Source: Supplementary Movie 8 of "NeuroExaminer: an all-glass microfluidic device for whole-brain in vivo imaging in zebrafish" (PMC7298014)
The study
The authors build a laser-structured glass microfluidic chip, in an open and a closed version, meant to hold a living zebrafish larva without agarose while its brain is imaged by light-sheet microscopy.

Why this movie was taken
A reviewer asked to see a larva in the chamber before imaging. Two bright-field, real-time recordings (10 s, 30 frames per second, clock in seconds at lower right) show the same larva, 6 days post fertilization, Tg(elavl3:H2B-GCaMP6s) in the transparent crystal background, in the closed chip. Larvae were briefly anaesthetised with mivacurium chloride and oriented by hand. The calcium sensor is not being read out here; colours are only illumination. Left (cyan frame): seen through a stereomicroscope after insertion through the fish sluice. Right (magenta frame): seen through the light-sheet microscope just before imaging; dotted white lines outline the mirrors attached to the detection objective. Each panel has a white scale bar (length not given in the available text).

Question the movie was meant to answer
How does the larva sit in the closed chip before imaging, and does its position or any part of it change over 10 s?

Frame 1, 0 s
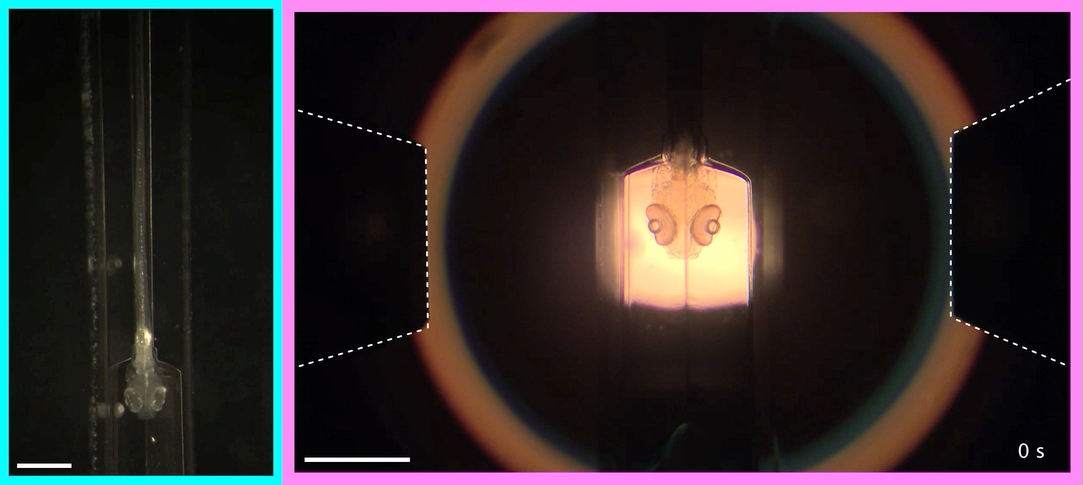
The animal is a 6-day-old zebrafish larva whose small, transparent brain already drives vision, balance and swimming. Its neurons carry H2B-GCaMP6s, a nuclear calcium sensor that brightens after activity, but nothing here reads it out. Crystal larvae lack the skin and eye pigments that would block light, so even the retina is translucent: each eye appears as a pale cup around a clear lens, which should let a light sheet enter the brain from the side. Mivacurium blocks acetylcholine receptors at the neuromuscular junction, so it stops skeletal muscle rather than silencing the brain. The heart does not depend on those receptors, and at this age much oxygen still enters through the skin, so a paralysed larva can survive.

The larva now lies with its head free in the wide chamber and its trunk in the narrow channel behind. The eyes sit nearly mirror-image with lenses facing outward, indicating a level head with little roll. The brighter tissue just behind the head in the stereomicroscope view is probably swim bladder and gut. The straight midline line continues past the snout, so it belongs to the chip. The recording tests whether this posture holds; one frame cannot show paralysis, heartbeat or eye movement.

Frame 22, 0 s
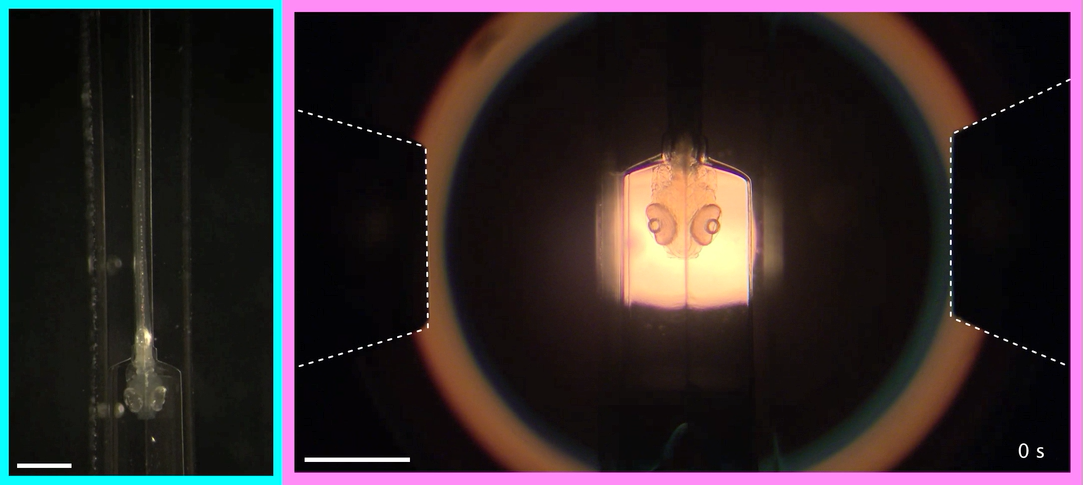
The larva's heart beats while the rest of its body holds still through this first fraction of a second. A reddish patch on the midline beneath the hindbrain, just in front of the channel mouth, darkens and pales about twice, as the heart fills with blood and empties. The eye cups and lenses keep their angle, and the snout and the back of the head stay in place relative to the chamber walls. In the stereomicroscope recording the head also stays where it was at the channel mouth. No trunk bend or eye turn appears, although a zebrafish swim bout usually takes only a few tenths of a second and a saccade less.

This is what mivacurium should produce: trunk and eye muscles need nicotinic acetylcholine receptors to contract, whereas the heart makes its own rhythm. Motor neurons could still be firing into blocked muscle, unseen here. So short a wait is weak evidence for the block, however: unparalysed larvae also pause between bouts, and the narrow channel would hold the trunk anyway.

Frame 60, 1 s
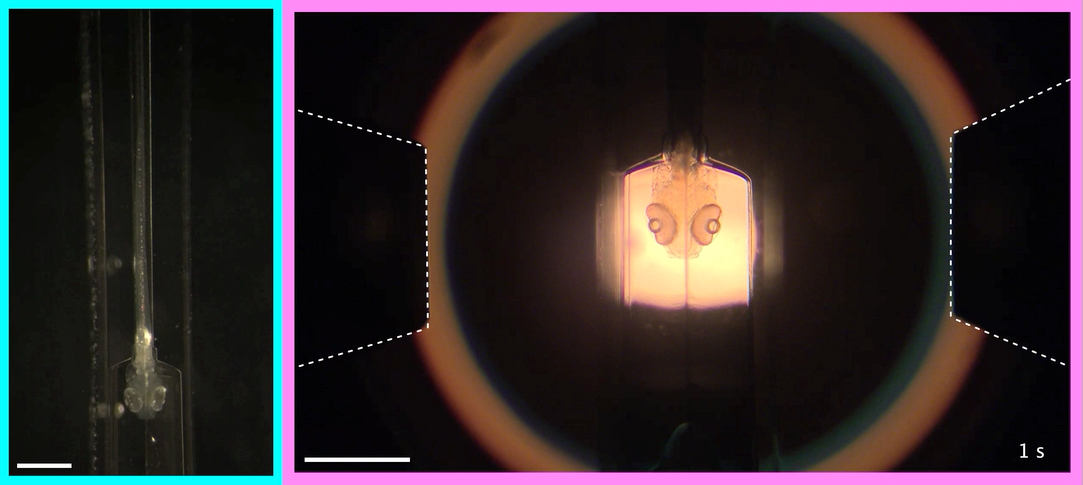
The heart keeps beating, with about three more beats in this interval, or roughly 160 a minute. That is somewhat slower than the roughly 190 a minute reported for 5- to 7-day-old larvae in one study [PMC11413934], but temperature alone could explain the difference. Apart from this pulse the larva stays still: its lenses keep the same angle, the snout outline holds, and the head stays at the channel mouth in both recordings. Freely swimming larvae of this age often start a bout about once a second, so a missing bout now counts a little more toward muscle block, though not decisively.

The jaw is a further clue. Larvae can pump water over the gills with rhythmic jaw and gill-cover movements, driven by skeletal muscle that mivacurium would also block. No such rhythm shows at the snout or the sides of the head, but small movements seen from this angle could be missed. The head also does not drift passively, so any fluid flow in the chamber is too weak to push it visibly. Each heartbeat does rock the whole head very slightly sideways, too little to see by eye.

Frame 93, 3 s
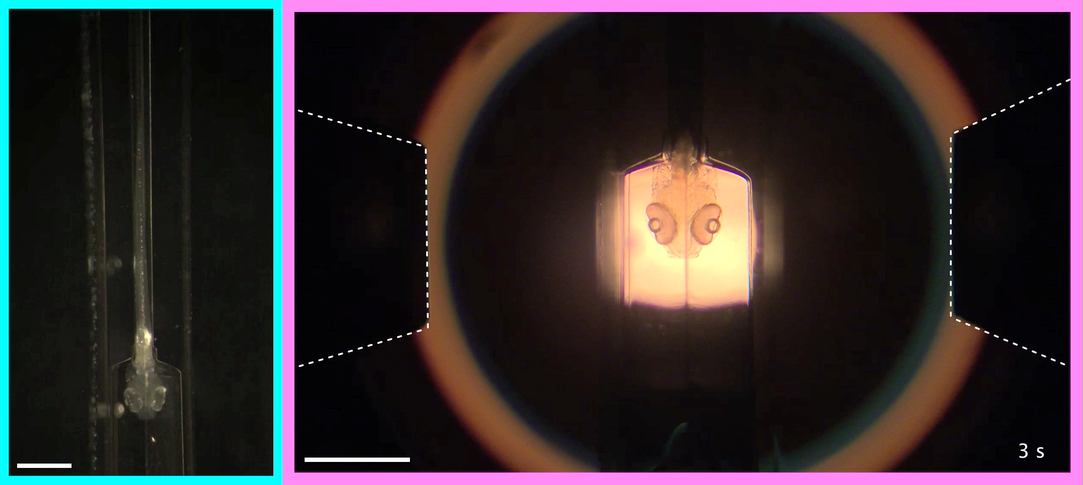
The larva made no posture change or eye turn in this interval, while its heart beat about three more times at a steady rhythm. Its eyes, snout and the back of its head keep their places, and the head stays at the channel mouth. Because the two views are separate recordings, each now gives about three seconds of stillness in the same animal.

The eyes are the most useful test, because the channel grips the trunk but leaves them free to turn. Both hold the same near-symmetrical angle to within a fraction of a degree, with no saccade or slow drift. If mivacurium has blocked the eye muscles, the eyes probably rest where their passive, elastic tissues leave them, whatever the oculomotor neurons command. However, alert larvae can hold their gaze for several seconds between spontaneous saccades, so this supports muscle block without proving it. For imaging, steady eyes matter because they lie in the path of light entering from the side.

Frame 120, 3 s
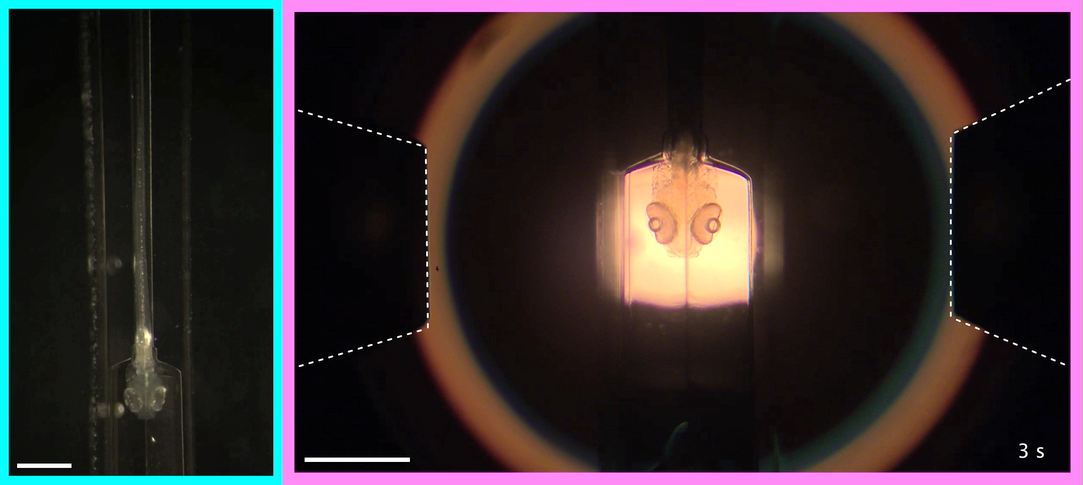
The heart beats two or three more times while the larva otherwise stays still through this further fraction of a second. Both lenses hold their angle at every point, and the snout and the back of the head keep their places against the chamber, so no quick twitch or eye flick that returned to its start shows up either. The head also stays at the channel mouth in the stereomicroscope recording.

The interval is too short to add much to the case for muscle block, but it speaks to a different cause of movement. A tail flick inside the channel would probably jolt the head forward or sideways, because skull and trunk are joined by a stiff notochord and spine. The head shows no jolt beyond its slight rocking with each beat, so the hidden trunk is probably quiet too, although the snug channel could absorb a weak contraction. Stillness says nothing about whether the brain is active.

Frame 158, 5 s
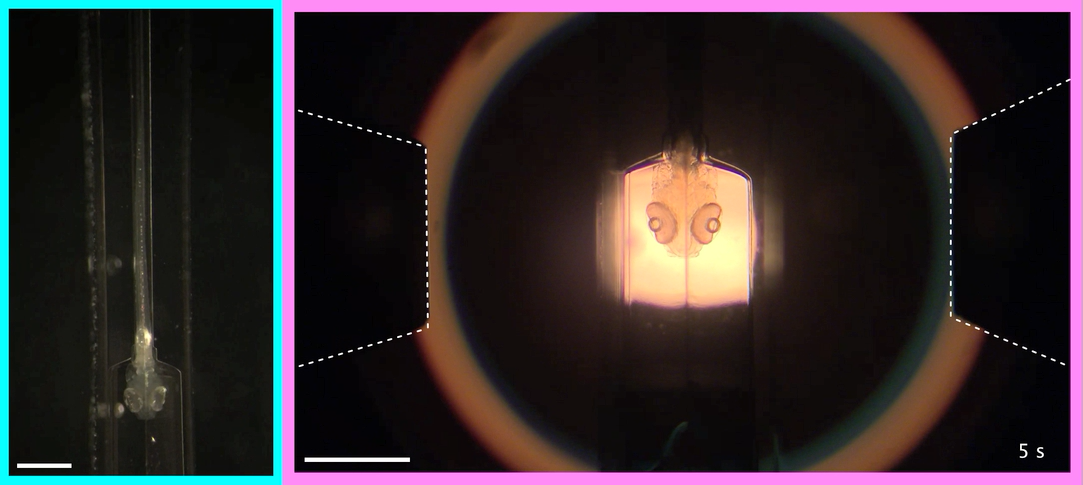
The larva kept its posture over this interval, with only its heart at work: about three more beats, still evenly spaced. About half of the recording has now passed without a bout, a saccade or a jaw movement. Its eyes, snout and the back of its head keep their places, and the head stays at the channel mouth in both recordings.

The steady posture also bears on balance. In other work, free larvae stay upright actively: the inner ear senses tilt and drives corrective movements, and because their centre of gravity lies in front of their centre of buoyancy they rotate nose-down whenever they stop swimming [PMC13678715]. With muscles blocked, those reflexes could not act, and a loose larva would tend to tip. Here both lenses stay equally exposed and the snout stays where it was, so the head is not visibly rolling or sinking. The channel around the trunk is probably supplying the support that muscles normally give, although this movie cannot separate its contribution from that of the drug.

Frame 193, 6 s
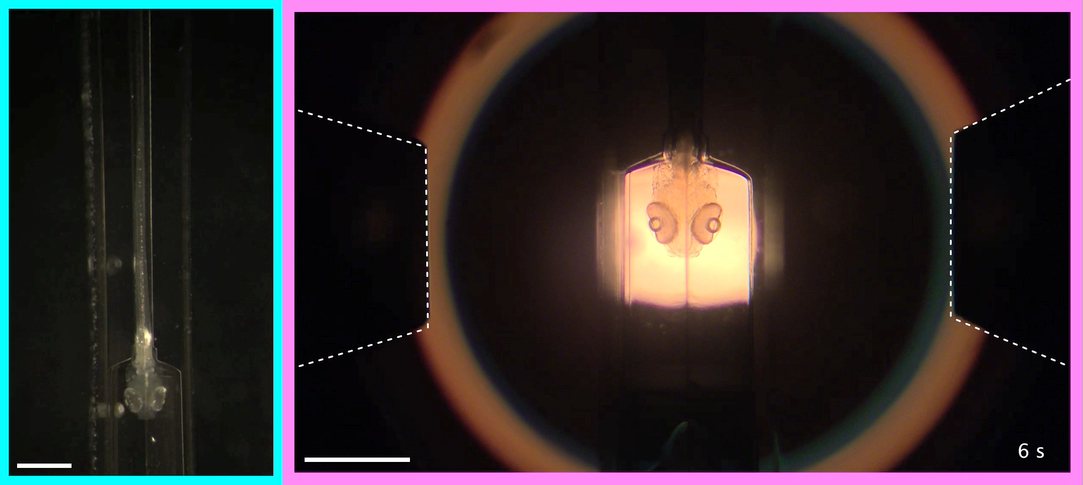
The larva kept its posture over this further second while its heart beat about three more times. Both lenses keep their angle, the snout and the back of the head hold their places, and the head stays at the channel mouth in both recordings. No bout, eye turn or jaw rhythm appears, as expected if mivacurium is still blocking skeletal muscle and sparing the heart.

The pulse does reach the head. With each beat the eyes and snout rock together sideways by about one seven-hundredth of the distance across the eyes, then return. Judging from the typical head width of such larvae, that is roughly a micrometre or less, a fraction of the 5 µm or so of a neuronal nucleus, where H2B-GCaMP6s sits. The contracting heart probably pushes on the tissue around it, and because the trunk is held, the free head takes up the recoil. The rocking is too small to displace the larva from its imaging position, but movements within the brain itself cannot be followed here, so whether each neuron stays put must be judged from the light-sheet data.

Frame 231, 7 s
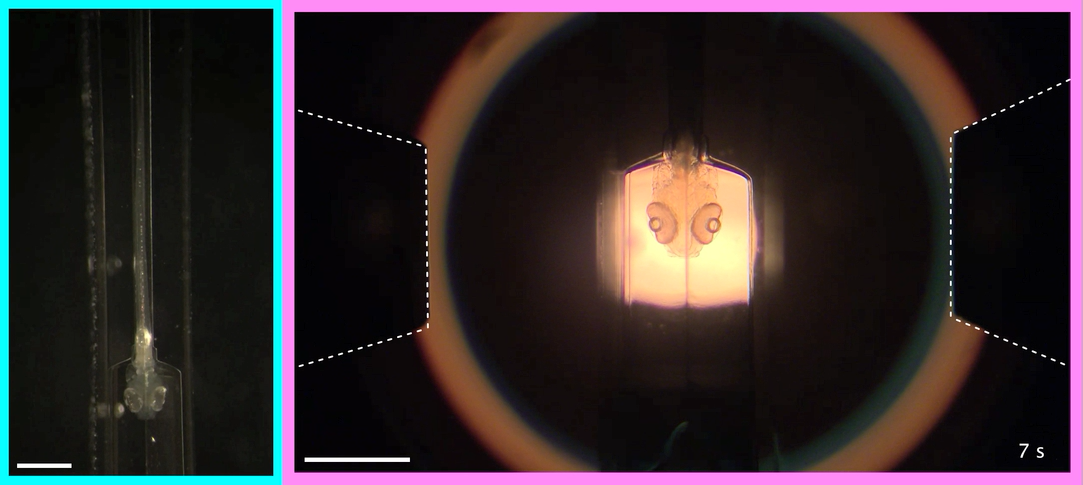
The larva kept its posture over this further second, and its heart beat about three more times. Both lenses keep their angle, the snout and the back of the head hold their places, and the head stays at the channel mouth in both recordings. One beat, at about 7.2 s, came with a larger sideways nudge: one eye and the snout moved about twice as far as with an ordinary beat and were back within about a fifth of a second. This was still only a micrometre or so.

The animal was exposed to mivacurium only briefly, so its block should fade as the drug leaves the neuromuscular junctions, probably over minutes rather than seconds. As receptors become free, the first sign would probably be weak, incomplete twitches of the eyes, jaw or trunk before full swim bouts return. The nudge could be such a twitch, but a single event this small could also come from a stronger beat or a chance fluctuation, so it is at most a weak hint of recovery. The near-stillness therefore describes the larva just before imaging; it cannot show whether the channel alone would hold the head once the muscles work again.

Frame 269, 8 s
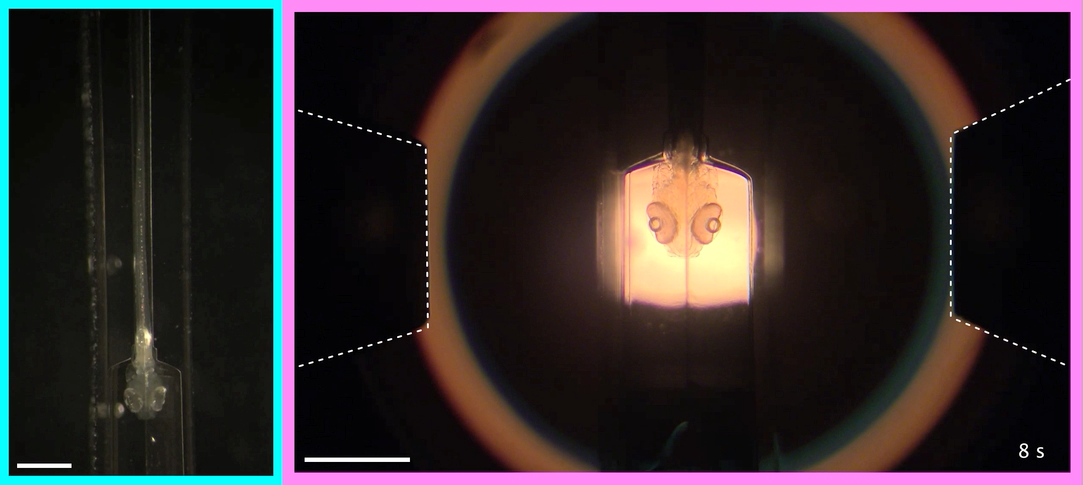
The larva kept its posture over this further second, and its heart went on beating at the same rate. Both lenses keep their angle, the snout and the back of the head hold their places, and the head stays at the channel mouth in both recordings. At about 8.8 s one eye moved sideways for about a tenth of a second, slightly farther than the other eye and nearly twice as far as with an ordinary beat, without turning. Because the two eyes differed, simple rocking of the whole head does not fully explain it; a weak twitch of eye or jaw muscle is possible, but the shift is only about a micrometre.

The larva makes no swim or eye turn although its head is strongly lit in the light-sheet recording. In other work crystal larvae follow moving stripes as well as wild-type larvae [PMC4933947], and retina and brain probably continue to process this light, since mivacurium acts mainly at the muscle. It is mostly sudden changes in brightness or moving patterns that trigger turns, swims or eye movements, though, and the illumination here is steady. The missing response therefore adds little to the case for muscle block.

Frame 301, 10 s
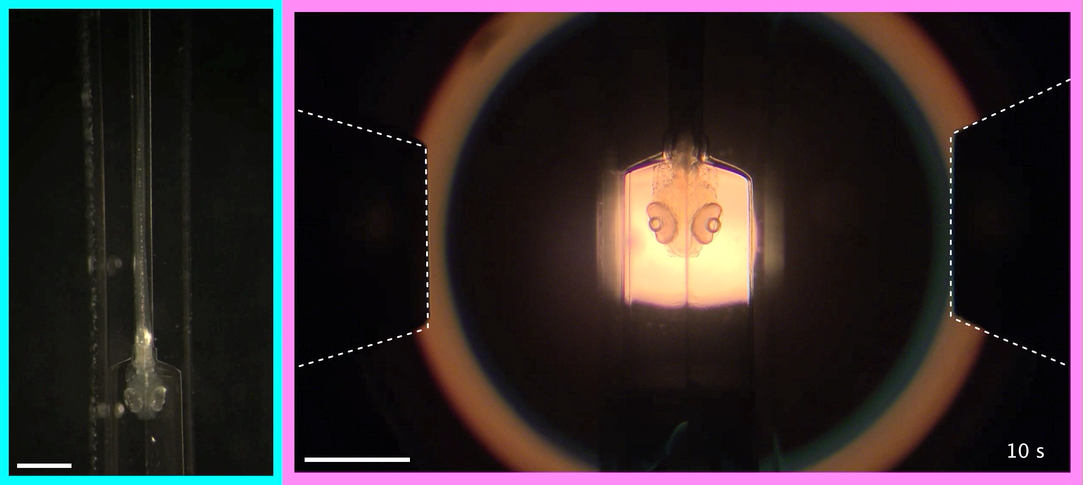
The larva held its posture to the end of the recording, with its heart still beating about 2.6 times a second, as at the start. Its eyes keep their angle, the snout and back of the head hold their places, and the head remains at the channel mouth in both recordings. Ten seconds would usually include several swim bouts in a free larva, so their absence fits muscle block, helped by the channel, without separating the two.

Stillness alone cannot show that the animal is well, since a dead larva would not move either. The heart settles this: about 26 evenly spaced beats in ten seconds show that the animal is alive and that its pacemaker and heart muscle work while its skeletal muscle stays almost silent. Two neighbouring parts of the pulsing patch darken in alternation, probably successive heart chambers or the outflow filling in turn, so the heart seems to be pumping blood rather than just twitching. The head also still transmits light and the lenses look clear, as in healthy tissue.

The head sits at the channel mouth under both microscopes, so this posture probably survived the transfer between them. Whether it lasts through minutes of imaging remains untested here.

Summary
A 6-day-old zebrafish larva lies with its head free in the wide chamber and its trunk in the narrow channel behind. Its near-symmetrical, outward-facing lenses indicate a level head. From 0 to 10 s, it shows no swim bout, eye turn, jaw rhythm, roll or visible drift in either recording. Its heart does move: a reddish patch beneath the hindbrain, just in front of the channel mouth, fills and pales about 26 times, evenly, at about 2.6 beats a second (158 a minute). Each beat rocks the head sideways by roughly a micrometre or less. At about 7.2 and 8.8 s, one eye moves about twice as far as with an ordinary beat.

Two things probably keep the body still. Mivacurium blocks acetylcholine receptors at the neuromuscular junction, so commands from the brain cannot contract trunk, jaw or eye muscle. The channel supports the trunk, replacing the active reflexes that normally keep a larva upright. The still eyes favour muscle block, since the channel does not hold them, but alert larvae also hold their gaze for seconds.

The steady heartbeat shows that the animal is alive and fits a drug that spares the heart, which does not depend on those receptors. Neuronal activity is not read out. Missing eye and skin pigment leaves the head translucent, which should let a light sheet enter from the side.

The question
The larva sits belly-to-back level, head in the chamber and trunk in the channel. Its posture does not change over 10 s; the beating heart is the one part that clearly changes. The light-sheet microscope frames at 0, 1, 5, 7 and 10 s show the stillness best, with lenses, snout and back of the head unchanged and both eyes turning less than a third of a degree; the stereomicroscope frames show the head staying at the channel mouth. The heartbeat shows best when consecutive frames just after 4 s are compared. The movie answers the question clearly for the head, eyes and heart. It answers only partly for the trunk, where weak contractions could be missed, and not for movements within the brain. It cannot separate muscle block from confinement or show stability through longer imaging. In the paper's 10-minute recording from the closed chip (Supplementary Movie 5), the brain image shifts slowly by about 2% of the head's width without a sudden jump, which suggests this kind of posture can last.

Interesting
First, the heartbeat reaches the free head. The whole-brain rate given in the paper, 0.29 volumes a second, is far slower than 2.6 beats a second, so the rocking could appear as slow, false intensity changes at the edges of small nuclei; I am moderately sure it is too small to matter for most cells. In other work, moving stripes in light-sheet images of larvae came from blood flow and vanished when the heart was stopped [PMC13541626]. Recording one plane at 30 frames a second or more, with the heart in view, would test it.

Second, both eyes keep a near-symmetrical angle, broken only by the two tiny nudges late in the recording. The angle could be the passive resting position of eyes whose muscles are blocked, and the nudges the first weak twitches of a fading block. I am moderately sure of the first and unsure of the second, since two events this small may be chance. Tracking eye position through drug washout, and in undrugged larvae in the same chip, would test both.

Third, no jaw or gill-cover pumping shows. The larva may be relying on oxygen diffusing through its skin, which in other work supplies larvae even when transport by blood fails [PMC3925185], but which could become limiting in a closed, narrow channel. I am fairly unsure, because small movements could be missed from this view. Side-view video, oxygen measurements and heart rate with and without flow would test it.

